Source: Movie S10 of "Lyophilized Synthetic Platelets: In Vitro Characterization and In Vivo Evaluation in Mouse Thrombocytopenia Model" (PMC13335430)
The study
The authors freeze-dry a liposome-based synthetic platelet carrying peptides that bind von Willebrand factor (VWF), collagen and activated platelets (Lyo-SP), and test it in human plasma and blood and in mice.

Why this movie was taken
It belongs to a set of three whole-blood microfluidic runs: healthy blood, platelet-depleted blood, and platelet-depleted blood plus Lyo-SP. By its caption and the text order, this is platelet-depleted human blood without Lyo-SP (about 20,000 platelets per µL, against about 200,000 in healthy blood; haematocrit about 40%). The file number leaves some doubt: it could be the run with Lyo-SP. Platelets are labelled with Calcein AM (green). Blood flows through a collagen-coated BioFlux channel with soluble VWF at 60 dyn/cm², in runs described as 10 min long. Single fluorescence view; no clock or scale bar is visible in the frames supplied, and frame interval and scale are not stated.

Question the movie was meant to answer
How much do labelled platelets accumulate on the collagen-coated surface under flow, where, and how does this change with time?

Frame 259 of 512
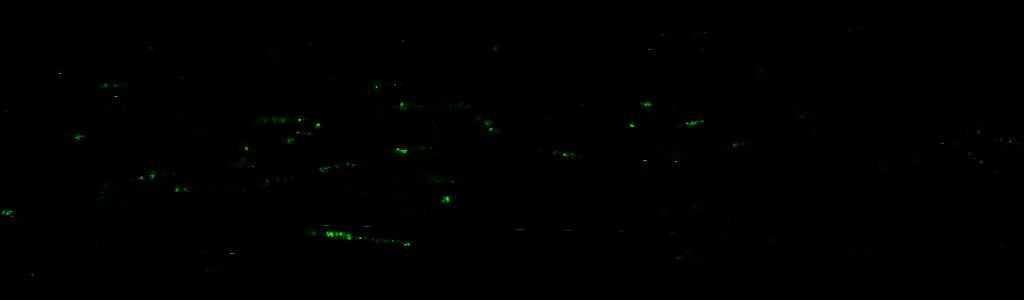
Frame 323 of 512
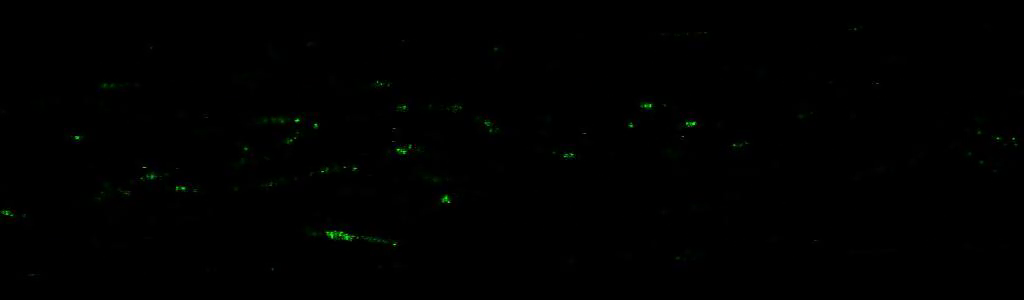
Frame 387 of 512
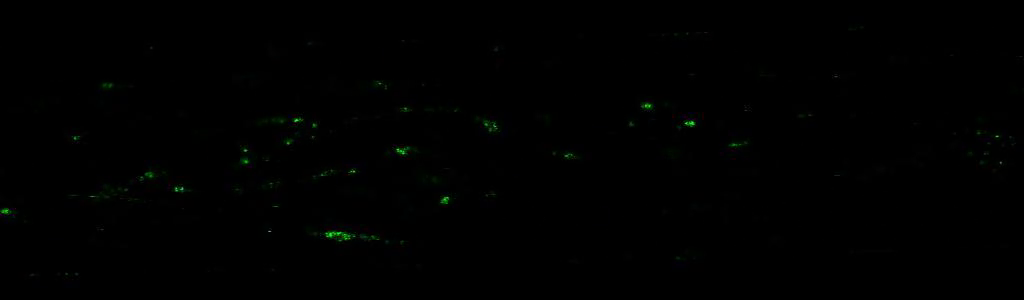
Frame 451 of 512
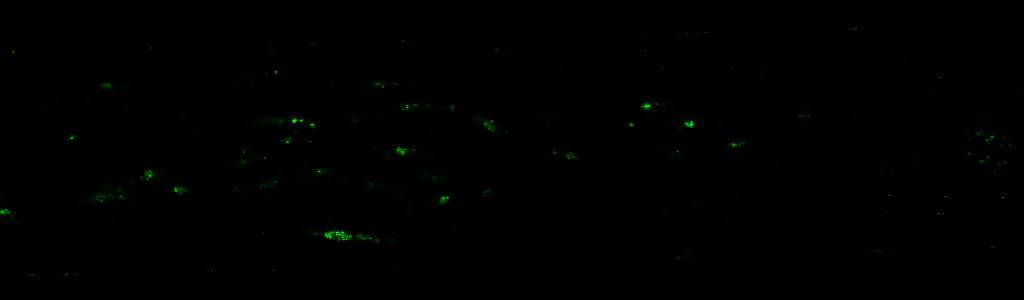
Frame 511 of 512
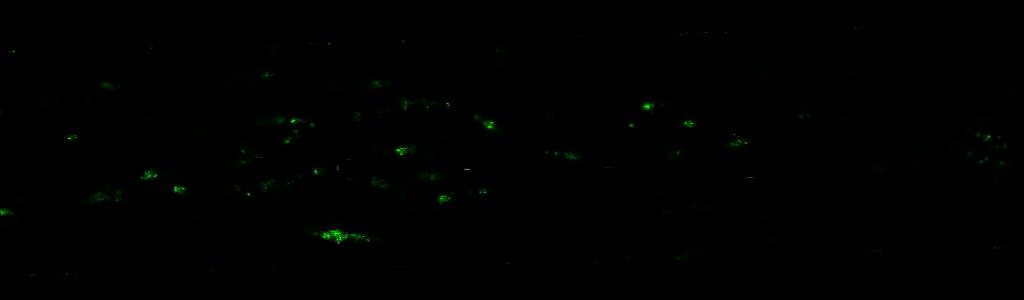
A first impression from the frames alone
The platelet tail draws back upstream, against continuing flow, and packs into the core. Frames: the tail reaches its longest around frame 235. Its tip bead and the bead behind it then retreat in order toward the core, the core-tail gap closes, and the core becomes denser and brighter. Nearby deposits, including the mid-field cluster, keep their places, so field drift is unlikely. Transit tracks still cross the field, so blood is still moving. Knowledge: drag and GPIbα translocation act downstream, so neither explains this. Platelet actomyosin can pull through integrin-held links. Inference: platelets contract a strand-linked string while perfused at arterial-range shear and at low platelet count, where few neighbours are available to pull. Slow recoil of a stretched VWF or collagen strand is the main alternative.

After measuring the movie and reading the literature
Platelet tails draw back upstream against flow
In one run of flowing platelet-poor blood, a string of platelets trailing behind a small clot grew downstream and then slowly drew back upstream while blood kept passing, which fits the platelet contraction already described for clots under flow but was not tested with inhibitors here.

No inhibitor, labelled strand, fibrin readout or flow record exists in these files, so the cause is untested. One comparison went against generality: the run with Lyo-SP (M11) shows no population-level retraction (r=-0.06).

The observation itself is real. In thrombocytopenic whole blood the longest deposit grows a beaded tail downstream, then draws it back. Beads slip rightward until about frames 200-235 and reverse. The tip travels from x=410 to 368 by frame 504, inner beads less, and the core hardly moves. Five isolated marks moved 0 to +1 px, so drift does not explain it.

It is not unique to this deposit, and not universal. Of 72 listed tracks, 12 moved at least 7 px upstream and 1 as far downstream. Of 69 downstream-side segments, 46% retract faster than 3 px per 100 frames and 12% go the other way; upstream-side segments barely move. The pattern is shortening toward an upstream anchor, not symmetrical contraction. Core brightening is partly new capture, since total signal rises by half.

Blood keeps passing. Dash counts are steady after frame 192, but dash spacing, from few trains, falls from 52 to 41 px and returns to 46. A fall of about 20% near the turning point is possible.

Among other movies, platelet-poor plasma (M6) retracts strongly, 94% of 50 downstream-side segments; there even upstream-side beads move upstream. Platelet-free particles on VWF and collagen (M4) do not: 1% of 131. Healthy blood (M9) retracts weakly on average, with clear single tails before its dashes vanish. Retraction was thus seen in 3 of 4 platelet-containing movies at population level, counting this one, and in 0 of 1 platelet-free movies measured. Time bases are unknown, so speeds cannot be compared. Particle deposits are an imperfect control for platelet strings. I put platelet contraction at about 75% and strand recoil at about 15%; actomyosin, integrins and absence of fibrin are inferred.

The source paper does not report it: Figure 5A-B gives endpoint images and endpoint fluorescence, and text and captions are silent.

The biology is known. PMC7596481 summarises Ono (contraction under flow, fibrin-independent, fastest downstream) and Auger (against the flow), and itself reports string-linked aggregates moving upstream. PMC6416331 shows platelet force under shear is myosin-dependent and persists in citrate. What is left is one bead-resolved tail at low platelet count and an untested Lyo-SP hint: a new case of a known kind, of modest interest.

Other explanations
1. Passive recoil of stretched VWF or collagen, about 15%. For: no inhibitor test; platelets could load a strand more than particles do; possible small fall in flow near frame 240. Against: M4 particles on VWF and collagen stay or creep downstream (1 of about 131 segments retracts); staggered reversal times; steady retreat over about 270 frames with no clear relaxation curve. M4 has particles and not platelets, so it is an imperfect control.
2. Falling or sheltered shear letting tails relax, about 7%. For: spacing 51.7 to 41.1 px, few trains; deposits grow. Against: transit continues, spacing partly recovers while retreat goes on, and M9 tails retract before its dashes vanish.
3. Apparent retreat from loss at the tip and capture near the core, about 2%. For: both occur. Against: continuous bead lines.
4. Drift or compression, about 1%: see isolated marks.

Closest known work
NEAREST OPENED: PMC7596481 (van Rooij 2020, passages). It reports that Ono et al. found contraction under flow at 1,800 s-1, thrombin- and fibrin-independent, Rho-kinase-dependent, fastest downstream; that Auger et al. found fibrin-independent contraction of platelet aggregates against the flow direction at 1,000 s-1; and that Muthard and Diamond found faster contraction downstream (about 6 vs 3 µm/min). Its own data: aggregates joined by long strings shrink and move upstream; shrinkage 4-8 µm/min. Same: direction, downstream bias, order of speed. Differs: its own cases are occlusive thrombi with flow stopping. Left as new: only a bead-resolved tail, n=1 main tail in one movie at about 20,000 platelets/µL, under continuing flow. Ono, Auger and Muthard papers were not opened; searches did not return them.
PMC6416331 (Ting 2019, passages): whole-blood aggregates on collagen + VWF pull posts under shear; blebbistatin, GPIb and αIIbβ3 blockade reduce force; citrate does not. Differs: post deflection.
PMC10877441 (passages): blebbistatin and platelet functions under flow; no tail retraction in passages read.
PMC7368055 (passages): thrombus contraction scores under flow.

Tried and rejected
Drift, repeated frames and compression. Full flow stop; a partial fall is not rejected. Packing alone as the cause of core brightening: rejected, total signal rises by half. The claim that neighbours keep their places: rejected, several of their tails retract. Generality to every platelet-containing run: not upheld, M11 is null at population level. One control run gave no output; a faster tracker reproduced the M10 numbers exactly and found the strong M6 motion, so its M4 negative counts.

